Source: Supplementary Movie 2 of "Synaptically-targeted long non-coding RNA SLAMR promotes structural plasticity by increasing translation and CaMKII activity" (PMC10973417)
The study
The authors examine a long non-coding RNA, SLAMR, in rodent hippocampal neurons, including where it is in the cell, how it behaves in dendrites, and its role in synapses and memory.

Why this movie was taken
To follow SLAMR in living dendrites with the MS2-MCP system. SLAMR is tagged with 32 MS2 hairpin loops, which are bound by MS2 coat protein (MCP) fused to GFP and carrying a nuclear localization signal. The cells are cultured rat primary hippocampal neurons, 15 days in vitro. Two stacked panels, labelled in the frames, each show a dendrite: top, MCP alone (control without MS2-SLAMR); bottom, MCP with MS2-SLAMR. The GFP signal appears dark on a light background. Spinning disc confocal, about 1 frame per second for 5 min (300 frames); playback is 30x real time. Dendrite length shown is 100 µm; analysed regions were more than 10 µm from the cell body. The direction of the cell body is not marked in the frames. No clock or scale bar is visible.

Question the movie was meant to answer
How is the MCP signal distributed along the dendrite, and how does it behave over time, with and without MS2-SLAMR?

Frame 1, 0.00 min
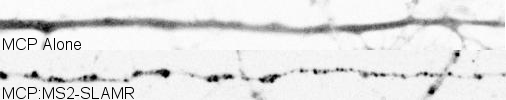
Each panel follows a dendrite of a cultured hippocampal neuron, a process whose microtubules run in both orientations and serve as tracks for kinesin and dynein. In other work, many neuronal RNAs are packed with proteins into granules that motors haul or that dock near synapses; whether SLAMR travels this way is what the movie probes. MCP-GFP binds the 32 hairpins on each tagged SLAMR, so many fluorophores can gather on one RNA. The nuclear localization signal should draw unbound MCP into the nucleus and lower the dendritic background.

At the start, MCP without its RNA target still fills the control dendrite almost continuously, reaching thin side branches, so nuclear import has not cleared it; it behaves like a soluble protein whose signal largely follows local dendrite volume. With MS2-SLAMR, MCP is instead concentrated in discrete puncta, some isolated and some crowded into larger clusters, with little signal between them. A crossing process also carries puncta. This fits SLAMR gathered into ribonucleoprotein granules, the larger ones probably holding several RNAs or several unresolved granules. Swellings of a thin, beaded process or MCP aggregates could look similar, and one frame cannot tell docked particles from moving ones.

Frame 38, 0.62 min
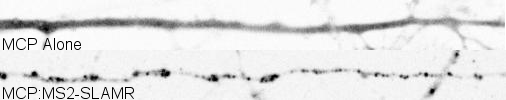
SLAMR-associated granules split into two behaviours: most puncta stay docked, while a few are hauled along the dendrite for many micrometres. The clearest one starts on the stretch between the mid-dendrite clusters and the thick crossing process and moves steadily toward that process, covering about 8 µm by 0.62 min at roughly 0.2 µm/s and passing docked puncta on the way. At least one other punctum ahead of it moves the same way at a similar rate. Such persistence over micrometres fits motor transport along microtubules and is hard to get from diffusion or a focus change. In other work, dendritic mRNA granules average about 1 µm/s during runs (PMC10946522), so these are slow.

Between the two mid-dendrite clusters, a granule leaves the edge of the smaller one at about 0.3 min and moves some 3 µm into the gap, until it overlaps a punctum already sitting there. Where a moving granule overlaps a docked one, the two could exchange roles unseen.

The large clusters keep their places, so the dendrite itself is not sliding. Swellings cannot explain puncta that travel, though they could still hold the clusters. MCP alone remains continuous, with no travelling particle.

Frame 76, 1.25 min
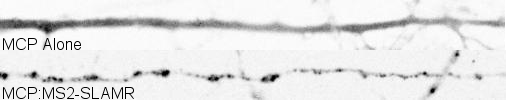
One SLAMR-associated granule completes a transfer between the two mid-dendrite clusters. The overlapping signal in the gap separates at about 0.68 min: one punctum stays where it had been from the start, and the other lies about 1 µm farther on. That one pauses near the same spot until about 0.95 min, then closes the last micrometre and merges with the larger cluster by about 1.08 min. From the edge of the smaller cluster it has covered about 6 µm in some 47 s, a mean of 0.13 µm/s with a pause. Clusters therefore exchange material, although overlap with the resident punctum leaves some doubt about identity, and merging within the resolution does not prove fusion.

The long runner keeps heading toward the thick crossing process, moving about 7 µm at the same 0.2 µm/s and passing further docked puncta, which stay behind. Another granule reaches a cluster of puncta just before the crossing process at about 1.15 min. The moving granules evidently do not stop at every docking site, which fits motor transport with selective or chance capture.

The large clusters hold position, and MCP alone still fills its dendrite without moving particles, supporting RNA-dependent granules.

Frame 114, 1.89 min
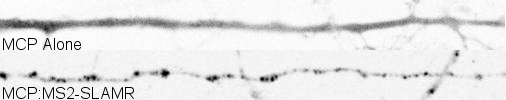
The long-running SLAMR granule reaches the puncta just before the thick crossing process at about 1.65 min and stops there. It has travelled nearly 20 µm from its first position at a remarkably even 0.2 µm/s, which is good evidence for processive transport, although it overlapped several docked puncta on the way. Its halt among stationary puncta fits capture at a docking site.

Meanwhile the larger mid-dendrite cluster rearranges. It begins as a compact, slanted mass and by the end reads as a short row of adjoining puncta about 3 µm long, so it probably holds several granules. On the side away from the gap, a small punctum also pulls out from about 1.5 min and moves roughly 2 µm away from the cluster. A slight focus change could sharpen the separations within the row but not produce this outward movement, and the frames cannot show whether granules fuse or exchange RNA.

Elsewhere, a faint particle runs some 6 µm in the direction opposite to the long runner, so traffic is bidirectional. Most clusters stay docked. MCP alone remains continuous, including at the small protrusion on its shaft, and forms no moving particles; its slight fading more likely reflects photobleaching than protein leaving.

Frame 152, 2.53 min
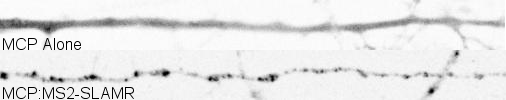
SLAMR transport continues away from the mid-dendrite pair. From about 1.8 to 2.2 min a granule leaves one of the clusters on the side away from the thick crossing process and runs about 4 µm to the next cluster at 0.17 µm/s. Between about 2.0 and 2.5 min another moves roughly 4 µm along the dendrite past the crossing process and stops at a docked punctum on its other side. It could be the earlier long runner resuming after a pause, but that link is a guess. Short hops between docking sites seem to be a recurrent behaviour.

The larger mid-dendrite cluster keeps its row of adjoining puncta for most of this interval, and the punctum at the end facing the gap creeps outward by about half a micrometre. The neighbouring cluster resolves into smaller puncta. On the far side, the small punctum that had pulled out of the larger cluster lingers a few micrometres away, then turns back and is closing on it again by the end, if it is the same particle. This reversal suggests opposed motors or a tether.

The strong punctum in the crossing process stays put. MCP alone remains spread through the shaft and its side branches, still with no persistent particles; its fine mottling changes from frame to frame and is probably noise.

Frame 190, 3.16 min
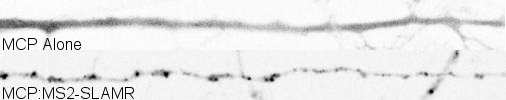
One SLAMR-associated granule now leaves the larger mid-dendrite cluster and moves toward the smaller one, opposite to the earlier transfer between them. The end of the cluster facing the gap tapers, and by 2.74 min a compact punctum stands out there. Over the next 25 s it moves about 2 µm without visible reversal and nears a fainter punctum where a thin process meets or crosses the dendrite. The main dark granule in the parent cluster stays put, so the whole dendrite did not slide.

This persistence favours motor-driven transport over free diffusion. At about 0.08 µm/s it is slower than the earlier granule runs and far slower than the roughly 1 µm/s averaged during runs by other dendritic mRNAs (PMC10946522), so it is probably opposed by other motors or dragged by a tether.

On the opposite side of the same cluster, the small punctum that had wandered out finishes its return and merges with the edge by about 2.65 min. The cluster thus gains and loses granules within seconds, which makes it a docking site with exchange rather than a fixed aggregate. Most other puncta remain docked, and MCP alone shows no comparable particle.

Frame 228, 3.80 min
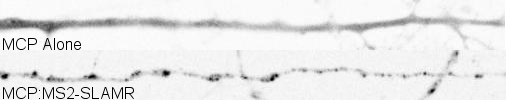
The SLAMR granule that left the larger cluster docks in the gap. It moves another half micrometre or so, reaches the fainter punctum beside the thin process by about 3.35 min, and then stays there. Its signal weakens only gradually and the punctum remains distinct to the end, so it has neither crossed to the smaller cluster nor come back. A run of about 3 µm in all, ending beside a punctum that was already parked, fits capture at a docking site; whether a synapse lies there is not reported.

Other granules begin to move. Beside the large cluster that precedes the mid-dendrite pair, a small compact cluster loosens, and part of it creeps toward its neighbour on the far side. Near the thick crossing process, a small punctum starts moving back along the dendrite toward the mid-dendrite pair from about 3.6 min.

The parent cluster, which began as adjoining puncta, again reads as a slanted mass with its darkest part on the side away from the gap, so the granules shift within a lasting anchoring site. In the crossing process, the strong punctum looks elongated after about 3.70 min, which could be separable granules or focus. MCP alone still fills its shaft and side branches, with no traceable path among its changing darker patches.

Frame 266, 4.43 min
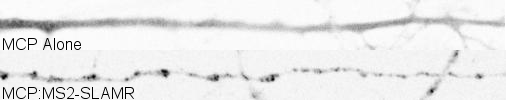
SLAMR granules move slowly back along the dendrite at two places while most stay docked. Near the thick crossing process, a small punctum that had started out shortly before continues toward the mid-dendrite pair and reaches a docked group by about 4.3 min. It has covered roughly 3 µm at under 0.1 µm/s, opposite in direction to the long run seen early on. Beside the large cluster that precedes the mid-dendrite pair, part of a small loosened cluster creeps about 2 µm to its neighbour and merges with it. From about 4.15 min, a faint particle also leaves a more distant cluster and runs toward the next one. Opposite movements in one dendrite fit its mixed microtubule orientation or the use of both kinesin and dynein, which the movie cannot tell apart.

The large cluster before the mid-dendrite pair shows that it holds several granules. Its compact mass reads by about 4.01 min as two adjoining dark parts, and from 4.21 min the darkest part sits toward one edge of the dendrite with a weaker part below it. These shifts are only about half a micrometre, so tilt or focus could contribute. The larger mid-dendrite cluster also loosens again, and the granule in the gap remains parked. MCP alone remains continuous, without traceable particles.

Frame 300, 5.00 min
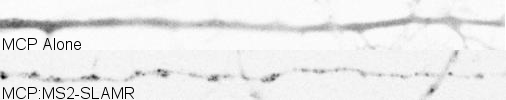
SLAMR granules are still being released and redocked in the last half minute. The faint particle in transit reaches the next cluster at about 4.5 min, after roughly 3 to 4 µm in 25 s. On the far side of the larger mid-dendrite cluster, a slowly creeping punctum merges with the next docked one by about 4.75 min. Just before the thick crossing process, a strong docked punctum separates into two that end about 2 µm apart, and another granule moves on past the docked group nearby. Docked puncta can therefore hold more than one granule and let one go.

The large cluster before the mid-dendrite pair loosens further. It opens by 4.62 min into two dark parts about 1 µm apart, and by 4.82 to 4.90 min each looks subdivided, suggesting at least three granules. They spread within the same micrometre or two, as a flexible tether would allow; tilt could add to the separation.

Puncta in both the dendrite and the crossing process dim together in the last seconds while MCP alone does not, so a focus change is likelier than RNA release.

Over five minutes, SLAMR granules are mostly docked, with a minority moving both ways, one for nearly 20 µm. MCP alone stays continuous, so the puncta and their traffic depend on tagged SLAMR, although two dendrites cannot show how typical this is.

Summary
MCP-GFP reports tagged SLAMR by binding its 32 hairpins, so many fluorophores can gather on one RNA. Without that target, MCP filled the control dendrite, its side branches and a shaft protrusion from 0 to 5.00 min, as a soluble protein would despite its nuclear localization signal. With MS2-SLAMR, MCP was concentrated from the start in puncta and clusters, probably ribonucleoprotein granules. Most stayed docked, but a minority travelled. One ran nearly 20 µm toward the thick crossing process between 0 and 1.65 min at about 0.2 µm/s, passing docked puncta. Another left the smaller mid-dendrite cluster at about 0.3 min and merged with the larger one by about 1.08 min, 6 µm away. Further hops of about 4 µm followed between 1.8 and 2.5 min. From about 2.74 min a granule left the larger cluster the opposite way and parked in the gap by 3.35 min, after about 3 µm. From 3.6 min, slower movements, mostly of 2 to 4 µm, continued in both directions, while the clusters kept rearranging. Both dendrites lost about half their signal, mainly by bleaching.

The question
MCP alone is continuous along its dendrite and forms no traceable particles, whereas MCP with MS2-SLAMR is punctate, mostly docked, and includes granules that move both ways and pass between docking sites. The movie answers the distribution question clearly for these two dendrites: the contrast is present at 0.00 min and persists at 1.25, 2.53, 3.80 and 5.00 min. It also answers the behaviour question for this pair, through the long run from 0 to 1.65 min, the transfer from 0.3 to 1.08 min and the opposite movement from 2.74 to 3.35 min. The companion Supplementary Movie 1 shows the same contrast, with long runs only when MS2-SLAMR is present. Direction relative to the cell body, the typical mobile fraction, the motors and the nature of the docking sites remain unknown from this movie.

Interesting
First, moving granules pass some docked puncta and stop at others, and clusters both receive and release granules (1.08, 2.65 and 2.74 min). Other MS2 reporter RNAs also dock near synapses and leave again, with about half stationary over a minute (PMC6639396). That the movement occurs is fairly certain; identity through each overlap is less so. Fast two-colour imaging with a postsynaptic marker, or photoactivating single clusters, would test it.

Second, the runs average about 0.07 to 0.2 µm/s, well below the roughly 1 µm/s of other dendritic mRNAs during their runs (PMC10946522). The granules may be large, tethered, or opposed by other motors. The speeds are fairly certain, the cause is not. Tracking many granules during inhibition of single motors would help.

Third, little MCP lies between SLAMR puncta, although it fills the control dendrite. RNA may sequester free MCP, but expression, display scaling or a thinner, beaded process could contribute. Confidence is low; matched MCP levels, a volume marker and SLAMR FISH would separate these.

